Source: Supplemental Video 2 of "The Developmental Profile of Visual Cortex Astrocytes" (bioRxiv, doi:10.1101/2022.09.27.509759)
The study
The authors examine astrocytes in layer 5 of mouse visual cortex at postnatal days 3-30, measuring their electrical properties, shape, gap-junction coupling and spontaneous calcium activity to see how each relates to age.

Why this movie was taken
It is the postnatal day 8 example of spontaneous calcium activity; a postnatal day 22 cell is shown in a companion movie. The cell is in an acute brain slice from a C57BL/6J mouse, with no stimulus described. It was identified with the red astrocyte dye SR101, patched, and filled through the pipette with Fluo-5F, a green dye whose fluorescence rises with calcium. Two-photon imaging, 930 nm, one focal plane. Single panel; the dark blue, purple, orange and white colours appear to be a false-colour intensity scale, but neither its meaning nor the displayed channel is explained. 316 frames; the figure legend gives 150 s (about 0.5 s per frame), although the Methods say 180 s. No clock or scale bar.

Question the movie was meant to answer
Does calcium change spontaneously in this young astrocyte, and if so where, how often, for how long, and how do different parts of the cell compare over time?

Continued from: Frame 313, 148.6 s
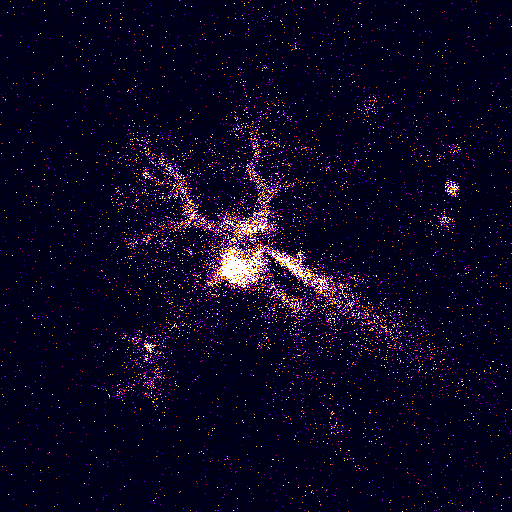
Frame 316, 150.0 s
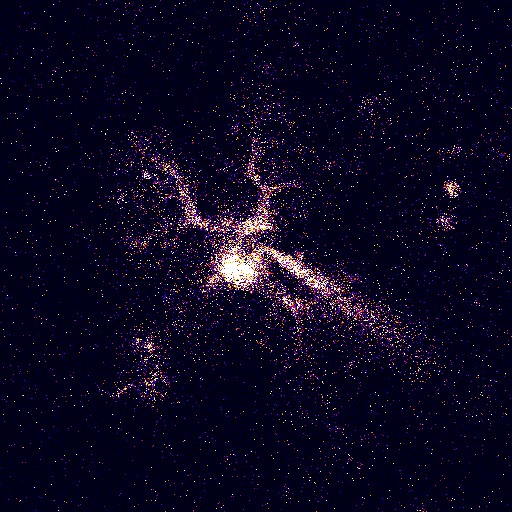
The astrocyte ends the recording with its compartments still out of step. The opposite main branch stays filled, and the thin process below it remains raised along its length to 150.0 s, flickering between frames. In the diffuse territory, the focal point at 148.6 s softens but stays well above its level of a few seconds earlier, and a distal branch is clearer at 150.0 s, as is the bend below the soma; none can be followed further. The branch bearing the side twig is quiet apart from its base.

Overall, calcium does rise without an applied stimulus: one widespread event near 52 s that reached the soma about 2 s after the main branches and was followed by an undershoot, and otherwise recurring local rises, mostly lasting a few seconds. Probably, semi-independent release sites are occasionally recruited together. Late in the recording the soma also brightened slowly, from about 115 to 140 s, which may be a change in resting calcium or in focus. One cell in one focal plane cannot show whether this pattern is typical of postnatal day 8.

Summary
This astrocyte handles calcium in partly independent compartments. Calcium probably comes from endoplasmic reticulum through IP3 receptors or enters across the membrane, and pumps then clear it. From the start, the opposite main branch and the thin process below it cycled, peaking near 11, 21 and 31 s, while a patch beyond the side twig was active at 3-10 and 33-45 s. At 36-50 s other fine processes rose separately, some spreading along branches. Near 51.4-51.9 s, processes on several sides rose within about half a second. By 52-53 s both main branches had filled, the side-twig branch most, from bend to tip first and then its base. The soma followed at 53.5-55 s. Most of the cell had recovered by about 60 s, then dipped below its earlier level and climbed back over 20 s or more. Local activity returned: the opposite branch near 64, 87, 103, 119, 127 and 148 s, the side-twig branch near 120-134 and 141-145 s, and the diffuse territory from 82 s to the end. No second widespread event appeared before 150 s.

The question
The movie largely answers it. Calcium does change without an applied stimulus, mainly in branches and fine processes. One widespread event occurred (compare 0.0, 53.3 and 59.5 s), alongside repeated local rises; 109.0 and 150.0 s show different compartments bright. Most rises lasted about 3-7 s, but the tip of the side-twig branch stayed raised for about 10 s and the distal diffuse territory from 96 s onward. The opposite branch peaked every 7-23 s, first about every 10 s. Compartments rose together in the widespread event and were only weakly related outside it. The postnatal day 22 companion cell shows no such event and its parts are less correlated, but one cell per age proves nothing. The soma joined the widespread event and later brightened slowly. Somatic amplitude is underestimated because of saturation, and thin processes can leave the focal plane. If recording lasted 180 s, all durations lengthen by one fifth.

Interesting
1. Distant fine processes rose first, thick branches about half a second to a second later, and the soma about 2 s after the branches (51.4-55 s). A shared input, such as transmitter, could have recruited the processes, and the soma may join only when enough of the arbor is active, as in adult somatosensory cortex, where the threshold is about 23% [PMC11649242]. Confidence is high for the order, low for the cause. Faster volumetric imaging, with tetrodotoxin or receptor blockers, would test it.

2. Direction varied within the same process. Beside the pipette, signal moved from patch to process near 38-41 s but from process to patch near 138-141 s; the thin process below the opposite branch rose from its far end near 49 s but after its parent near 103 s. Branches may hold several excitable release sites. Confidence is moderate. Line scans, IP3R2-knockout mice and calcium-free bath could separate release from entry.

3. After the widespread event the soma's rim fell nearly a fifth, and the proximal branches about a quarter, below their earlier level, then recovered slowly while the pipette and isolated spots stayed steady. Depleted stores or lasting pump activity could lower resting calcium. Confidence is moderate for the dip, low for its cause. A calcium-insensitive reference dye would exclude focus, and blocking store refilling would test the mechanism.

